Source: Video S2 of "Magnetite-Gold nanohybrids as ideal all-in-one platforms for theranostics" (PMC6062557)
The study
The authors make two-part particles (about 25 nm octahedral Fe3O4 grown on 9 nm gold seeds), coat them with a PEG polymer, attach dyes or a drug, and test them in 4T1 mouse breast cancer cells and in tumour-bearing mice.

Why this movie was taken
It is part of the study of particle delivery in living animals. Intravital microscopy of a subcutaneous 4T1-GFP tumour in an anaesthetised female BALB/c mouse, exposed by a skin flap, with Cy5-labelled particles (NP-Cy5) given into the tail vein (6.6 mg/kg Fe3O4 in the figure legend; 3 mg/kg in the methods). Single panel. Green: GFP-expressing tumour cells; red: NP-Cy5; blue: platelets (CD49b antibody); cyan: neutrophils (Ly6G antibody). Vessels are not labelled in the frames. Stated rate 0.1 frame/s for 30 min; the printed clock runs from 0:00:00 to 0:29:48. The exact injection time on this clock is not stated. Scale bar 200 µm.

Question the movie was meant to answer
Where is the particle signal found in and around the tumour over time after intravenous injection, and how does it change in each place?

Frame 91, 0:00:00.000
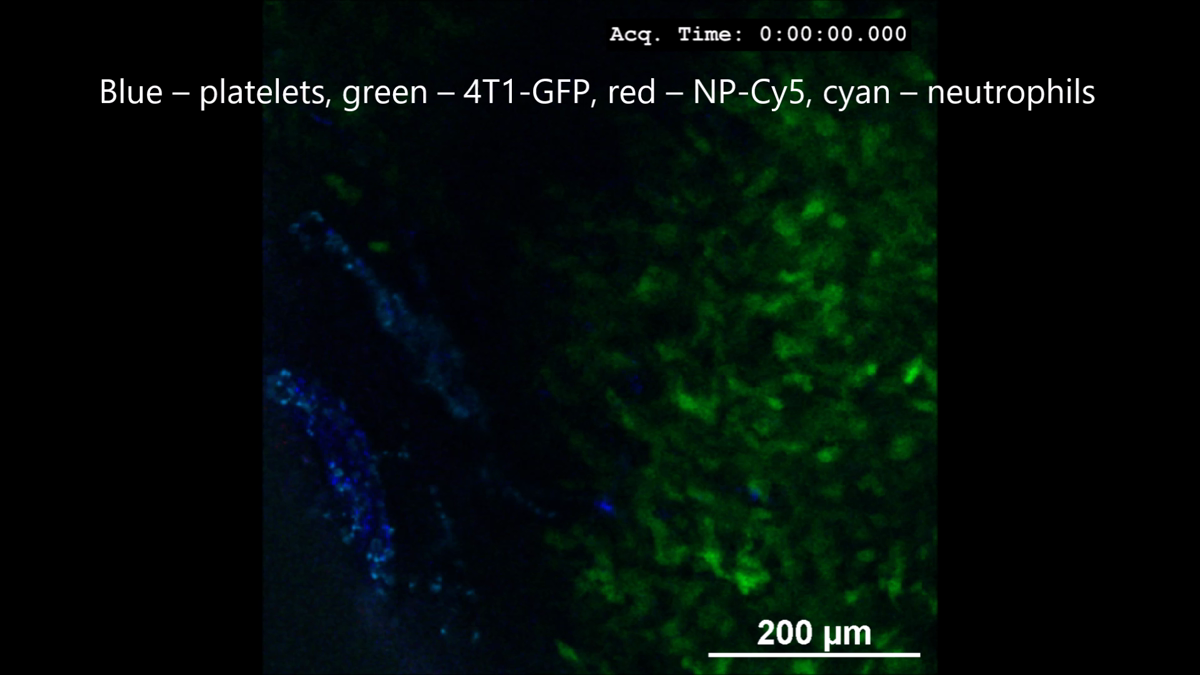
The system is the edge of a living 4T1 breast tumour with blood still reaching it. GFP-expressing cancer cells pack densely on one side and give way to a GFP-poor margin, probably host connective tissue with only a few scattered tumour cells. Two elongated bands in this margin, tens of micrometres wide, are almost certainly vessels: the vessels are unlabelled, but their blood cells outline them. In the band farther from the tumour, Ly6G-positive neutrophils cluster along the edges and at both ends while CD49b signal fills much of the interior, as expected of a venule with neutrophils held at its wall and platelets in its lumen. Surgery for the skin flap and tumour inflammation could both promote such adhesion. Thin files of neutrophil-sized spots nearby suggest capillaries, and a small CD49b-rich patch at the tumour border may be a platelet aggregate.

Injected particles must travel in plasma, then cross endothelium to reach cancer cells, or be captured by blood cells or phagocytes. Tumour vessels are often abnormally leaky, but unevenly so. The experiment asks which of these compartments NP-Cy5 enters, and when.

For now, NP-Cy5 is essentially absent from both vessels and tumour, so this frame serves as a baseline, probably before particles arrive.

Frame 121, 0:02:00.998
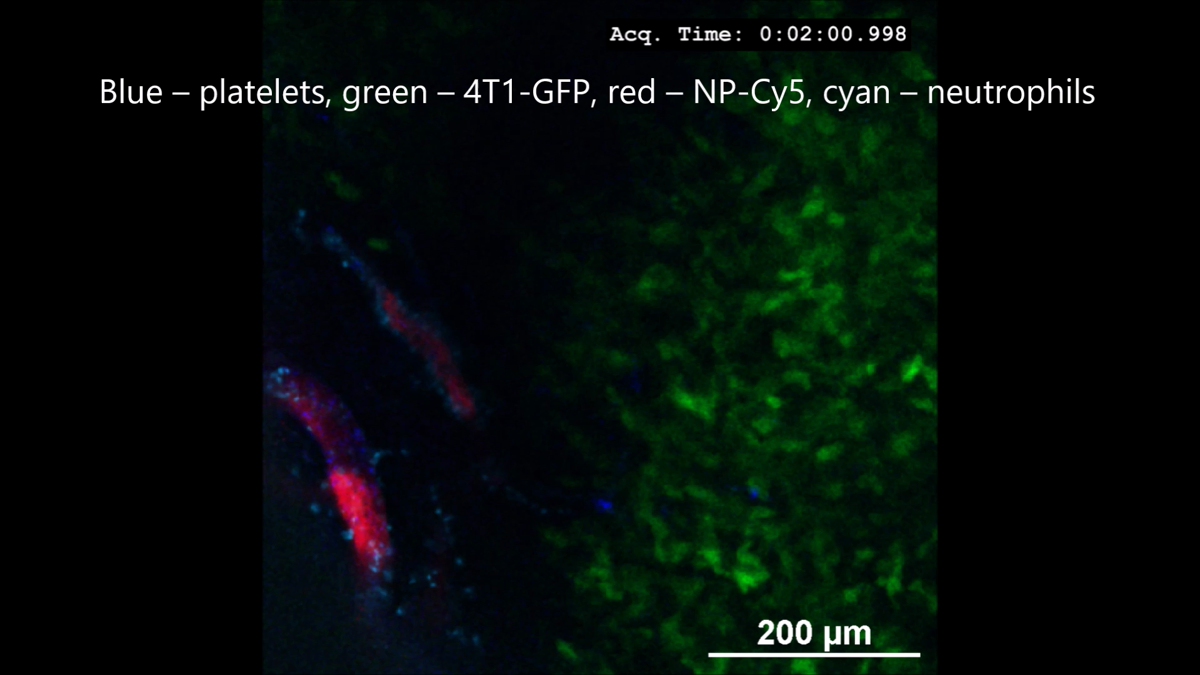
Injected NP-Cy5 has reached the tumour margin in the blood: after nearly two minutes with almost no signal, it fills parts of both bands within about 17 seconds. This confirms that they are perfused vessels and that the first frame was a pre-arrival baseline. Such abrupt filling fits a plasma-borne bolus, too fast for gradual uptake by cells.

The vessel farther from the tumour carries the stronger signal, with a sharp step along its length. If the image is scanned line by line, a bolus rising mid-scan could create that step, so it need not mean uneven flow or particle retention.

Ly6G-positive neutrophils border the particle-filled lumens, supporting attachment at the vessel wall, while several lie just outside and may have emigrated earlier. The thin neutrophil files show little NP-Cy5, and the GFP-positive tumour shows none clearly. Particles are thus mainly intravascular so far; delayed perfusion or low blood volume could explain the dark tumour.

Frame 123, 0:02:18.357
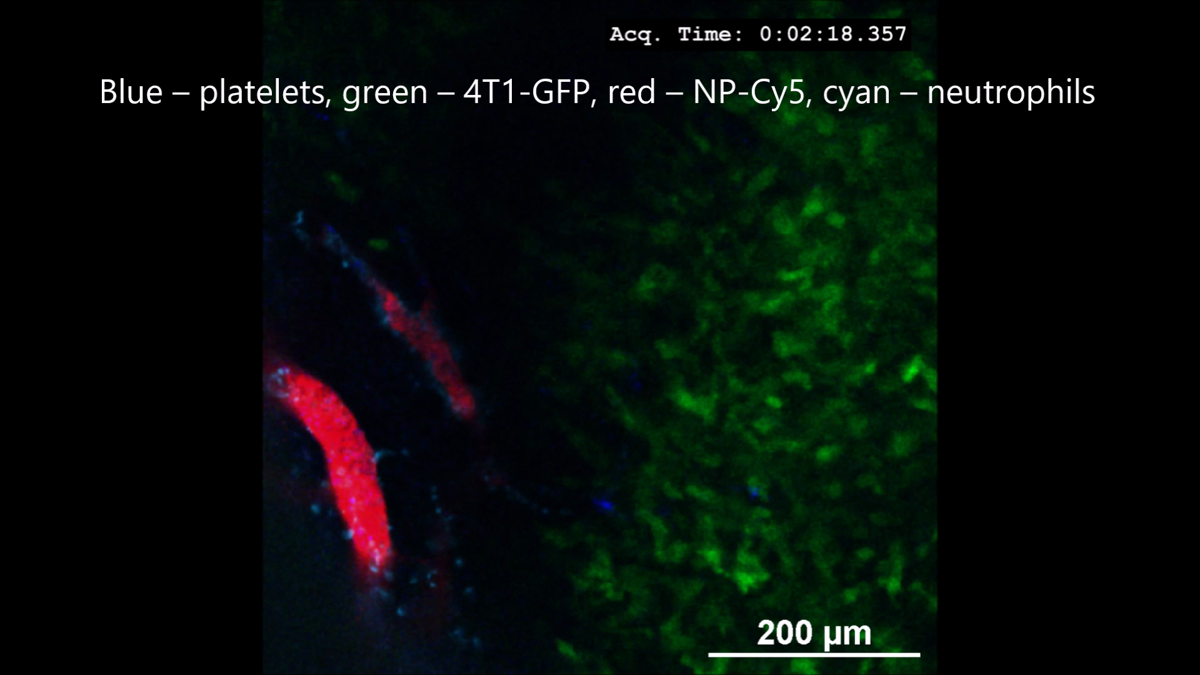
Blood has now carried NP-Cy5 through the whole visible length of the larger vessel within one 17-second interval. The sharp step is gone and both halves are similarly bright, close to the display ceiling, which supports the earlier idea that the bolus rose mid-scan and argues against a blockage or local particle capture. The endothelium is holding the particles so far: the signal ends sharply along most of the wall, with no clear halo in the surrounding tissue. Small darker spots in the lumen are probably blood cells displacing particle-laden plasma. CD49b signal in the lumen is unchanged under the new Cy5, so platelets were not swept away as the bolus came.

The vessel nearer the tumour brightens less and now shows a short side branch. Its dimmer signal could reflect greater depth, a smaller plasma volume or slower perfusion. Neutrophil clusters at the larger vessel's wall and ends largely keep their places, as adherent cells would. Below, a thin bridge from the larger vessel's lower end meets a faint blurred band beside the scattered neutrophils; because both fill with the bolus, they are probably small or out-of-focus vessels. The GFP-positive tumour still shows no clear particle signal.

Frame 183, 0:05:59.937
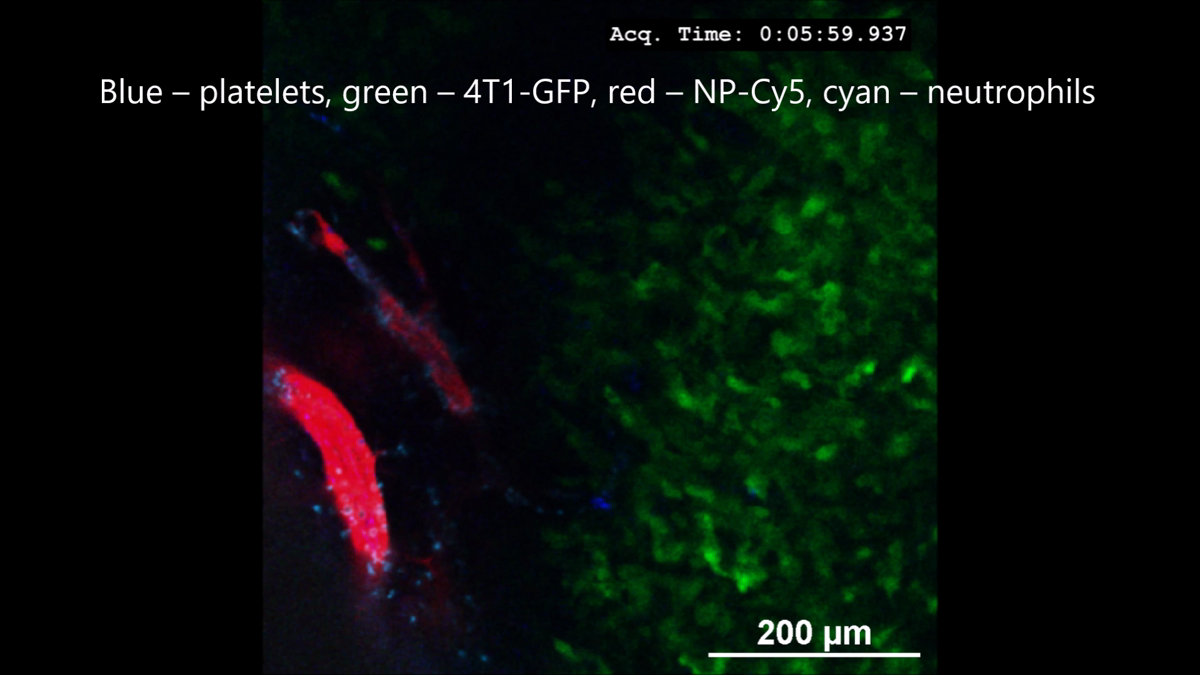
Plasma-borne NP-Cy5 is still circulating nearly four minutes after arrival, and a little is now probably leaving the blood. The larger vessel stays at the display ceiling, so its level cannot be compared, but the smaller, unsaturated vessel keeps its signal. Beyond the larger vessel's lower end and on its side away from the tumour, faint haze has roughly doubled. Between the two vessels a diffuse patch appears at about 3:25–5:00 and then levels off; a deeper, out-of-focus vessel fits that as well as leakage does.

Neutrophils are on the move. One that had sat at the larger vessel's tumour-facing wall pulls away and crawls out along a thin thread at roughly 5 µm/min, with little NP-Cy5 of its own, as an emigrating cell or one creeping along a tiny branch would. More Ly6G signal also gathers along the lower tumour-facing wall, though a depth shift near 3:30 adds to this.

The far end of the vessel nearer the tumour brightens gradually and now exceeds the rest, while a CD49b- and neutrophil-rich stretch stays dim; adherent cells may narrow it and slow plasma exchange. The GFP-positive tumour still shows no clear particle signal.

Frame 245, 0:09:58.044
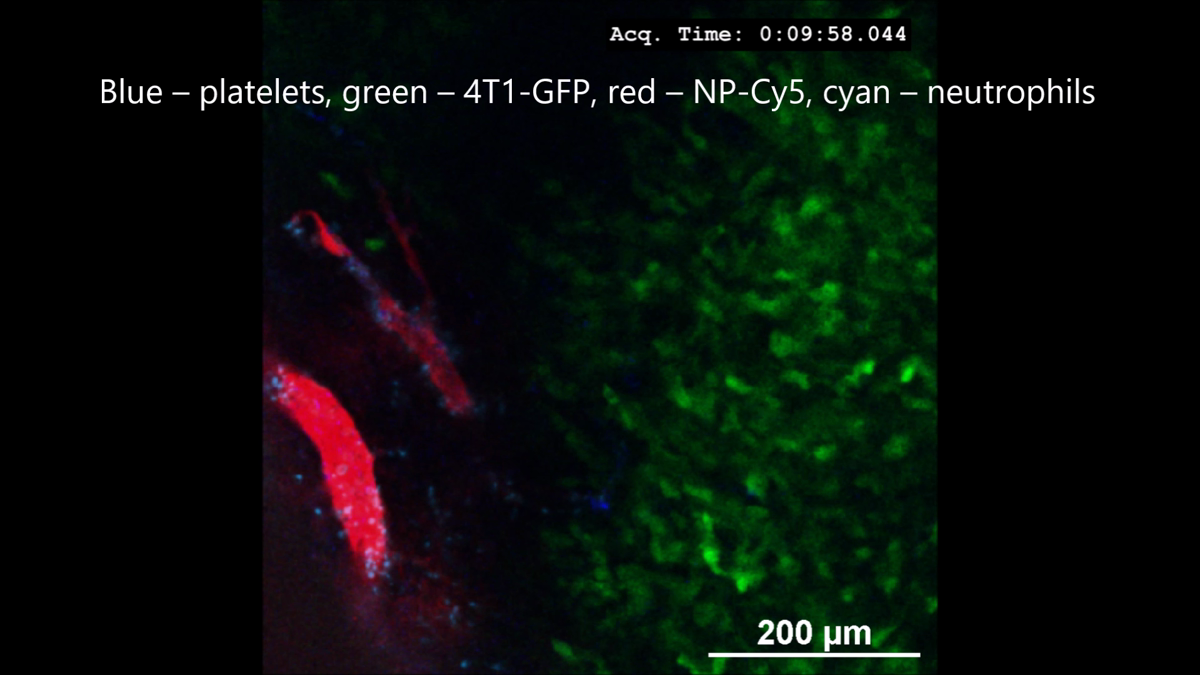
NP-Cy5 is leaving the vessels gradually while plasma still carries it eight minutes after arrival. The patchy haze beyond the larger vessel's lower end nearly doubles over these four minutes at a steady pace, and haze on the vessel's side away from the tumour rises by about half. Slow leakage fits this steady build-up; focus movement would be expected to give jumps. In 4T1 tumours, small Cy5-labelled magnetite particles were likewise seen to leak within 8–10 minutes, mainly as broad leaks (PMC10674452). Neutrophil proximity alone does not show that these cells cause the leak.

CD49b-positive flecks appear and vanish in the lumen between frames, probably passing platelets or other CD49b-bearing cells. Neutrophils stay clustered at both ends and along the lower wall, shifting only slowly, but those outside crawl at about 3–5 µm/min. The one that left along the tumour-facing thread turns off its end at about 7:00–8:30, while others remain on the thread.

The vessel nearer the tumour keeps its dim, cell-rich stretch, so restriction or exclusion of plasma persists. Its side branch is now continuous over a longer path, through better filling or a slight focus shift. GFP-positive tumour cells still show no clear particle signal.

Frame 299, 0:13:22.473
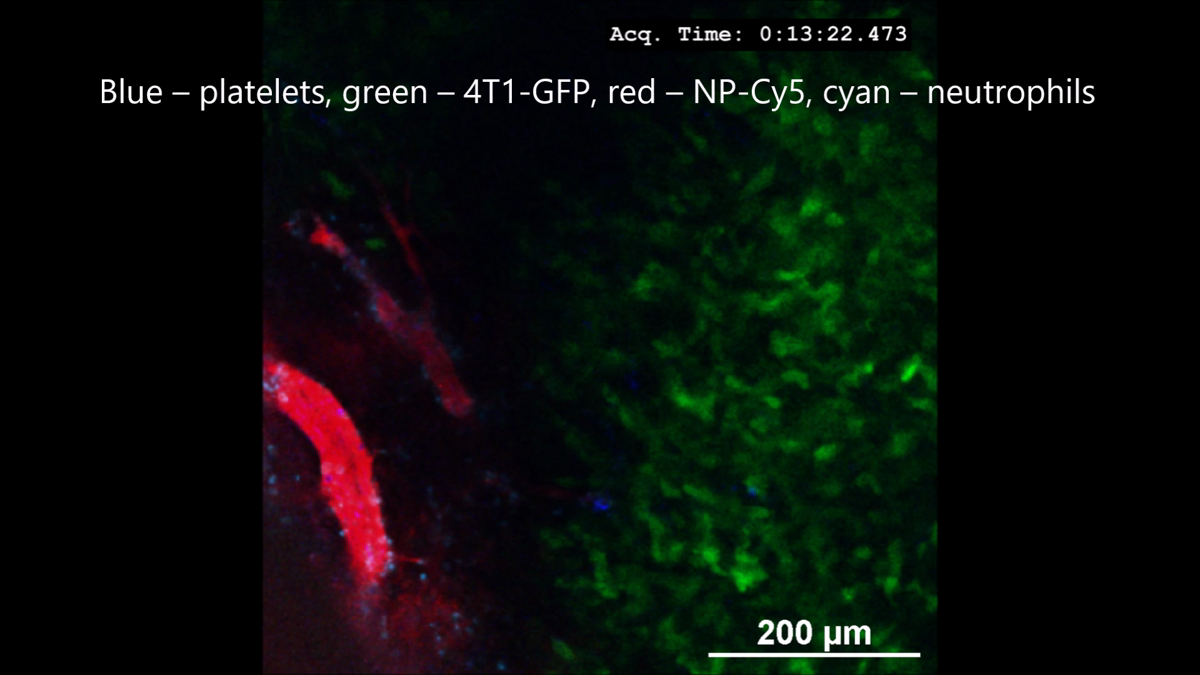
NP-Cy5 is accumulating outside the vessels, and a change of focus cannot explain it. GFP-positive cells change outline together during this interval and return almost to their 2:18 pattern, so the optical plane has moved back; yet at that matched depth the haze beyond the larger vessel's lower end is about six times stronger on the displayed scale. Slow leakage is therefore the better reading.

The same depth change probably explains why many neutrophil spots and rings over the lumen fade while those along its edges persist, and why the vessel nearer the tumour looks smoother and dimmer. Ly6G signal along the lower tumour-facing wall is nevertheless about twice what it was at 2:18, so neutrophils have probably gathered there. From about 10:15 another neutrophil moves out along the tumour-facing thread at about 4 µm/min, and a second crawls beside the small side vessel at the lower end; neither carries clear NP-Cy5.

The larger vessel still carries abundant particles more than eleven minutes after arrival, as a PEG coat would favour, with dark lengthwise streaks that are probably red cells. A faint NP-Cy5 thread toward the CD49b-rich patch has strengthened, perhaps a capillary at the tumour border; GFP-positive cells show no clear uptake.

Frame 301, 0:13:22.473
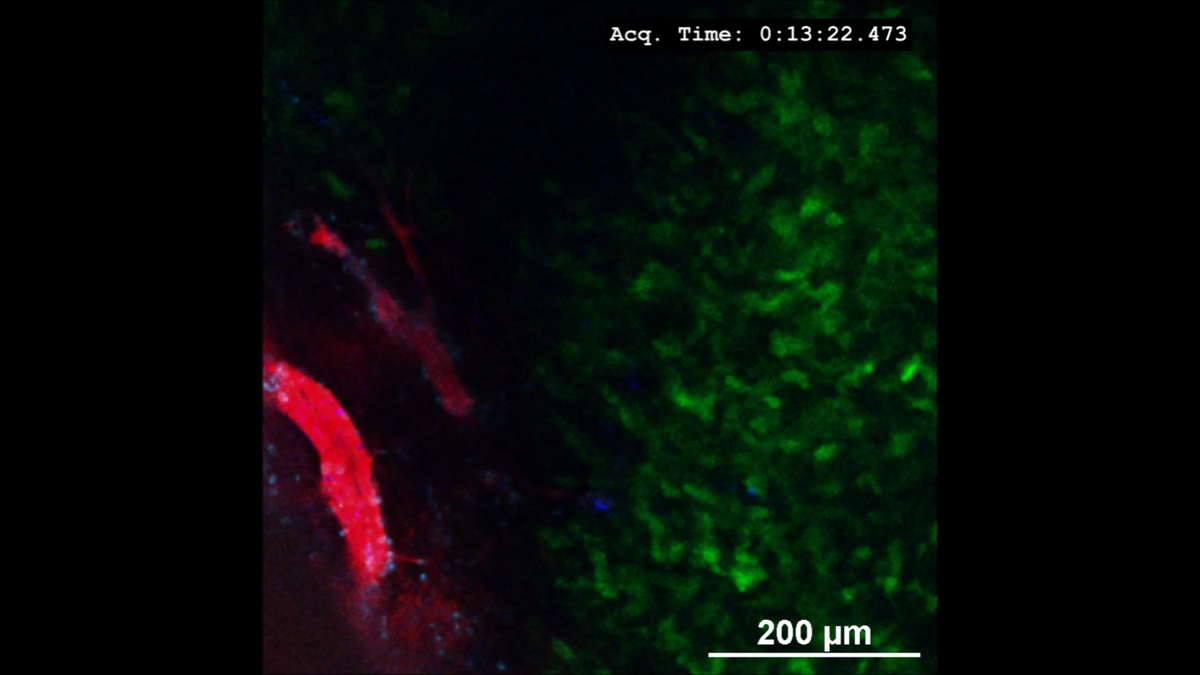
The system has not changed, because no time has passed: both frames carry the same clock and show the same moment of tissue. Vessels, neutrophils, haze and GFP-positive cells all match, so this pair says nothing new about circulation, leakage or uptake.

The only gain is a view of tissue that the caption had covered. There, beyond the far end of the vessel nearer the tumour, a thin file of Ly6G-positive spots and CD49b signal runs past a few scattered GFP-positive cells. It is probably a small vessel, yet it shows no clear NP-Cy5 more than eleven minutes after particles arrived, while the nearby forked side branch of the same vessel is plainly filled and sends one fading arm toward it. Slow or absent plasma flow would fit, as would a lumen too small or too deep to register, so particle delivery among these small vessels still looks uneven.

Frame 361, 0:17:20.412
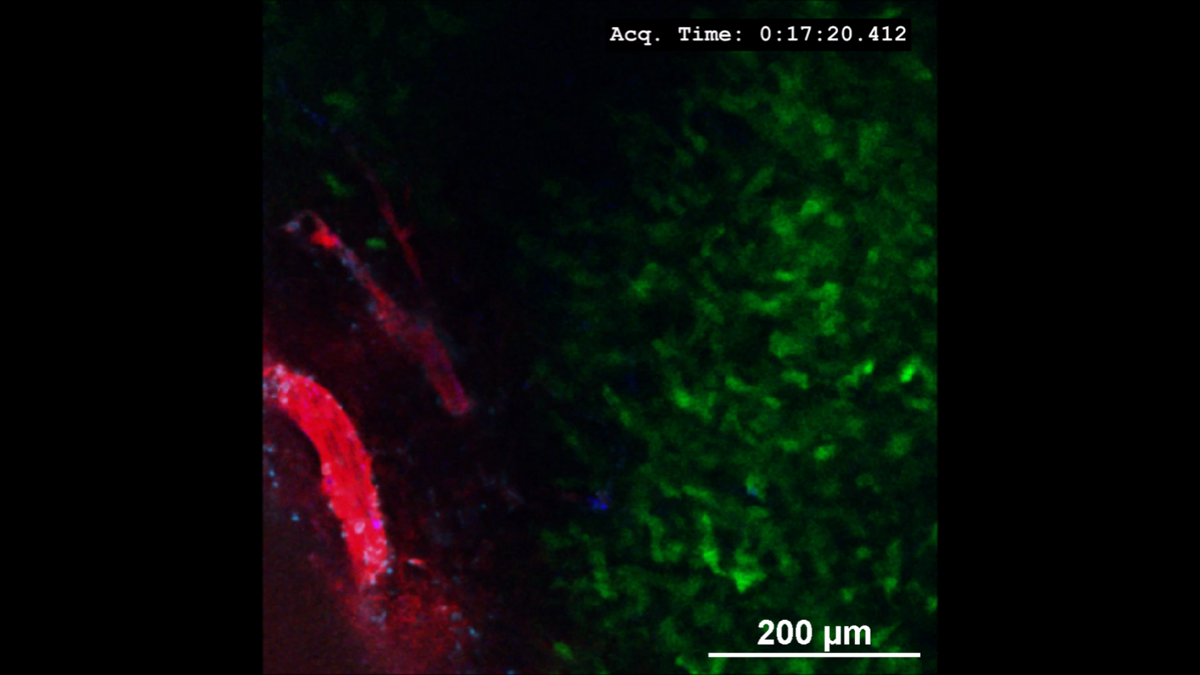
A particle-bearing cell now appears to be leaving the larger vessel. From about 15:20 a compact NP-Cy5 signal with Ly6G at its rear separates from the wall near the vessel's lower end and travels about 20 µm outward along the thin side vessel by 17:20, close to 6 µm/min. That pace and the paired signals suggest a neutrophil carrying particles, as was reported for magnetite particles in 4T1 tumours (PMC10674452); particle-rich plasma pushed ahead of a cell in a narrow lumen is the alternative.

Leakage continues in parallel. Haze beyond the lower end is about three times stronger than at 6:00–7:00, when the GFP-positive cells had almost the same outlines, so depth does not account for it. It shows a speckled texture, but no spot can be assigned to a cell. Neutrophils beading the lower wall shift only slightly over four minutes, supporting firm adhesion with slow crawling.

The smaller, unsaturated vessel is as bright as at a matched depth near 6:00, so plasma has not been visibly cleared. Its forked branch now reaches toward the CD49b-rich file, so the two may be one small vessel. Tumour cells still show no clear uptake.

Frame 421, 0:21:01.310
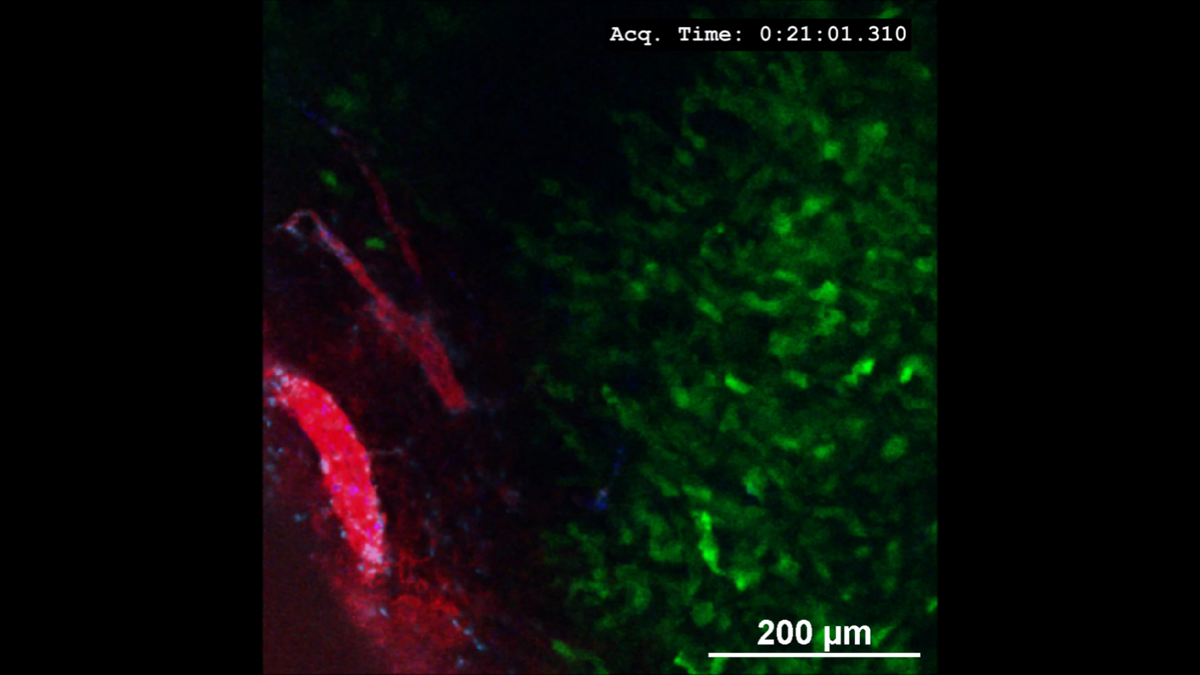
The particle-bearing, Ly6G-positive cell completes its exit: over three minutes it crawls a further 20 µm or so from the larger vessel at about 6 µm/min, NP-Cy5 still leading and Ly6G behind, then bends aside and loses its Cy5 signal near 20:30, probably by leaving the optical plane. A plasma column would not be expected to stay this compact while moving, so carriage by a cell gains support.

The vessel nearer the tumour also changes. Its dim, cell-rich stretch fills with NP-Cy5 while Ly6G and CD49b there fall, and its bright far patch fades, leaving one slender curved tube. At a tumour depth matched to 10:30 the stretch is about twice as bright, so blood cells have probably cleared and let plasma through, although a local tilt could contribute. The forked branch now runs continuously into the CD49b-rich file, so that file is probably perfused.

Neutrophil spots and CD49b flecks multiply over the larger lumen, but Ly6G signal there matches that at the same depth near 10:30, so the drift shown by GFP outlines explains them without recruitment. Haze beyond the lower end keeps rising and spreading toward the tumour, now with fine winding threads; GFP-positive cells show no clear uptake.

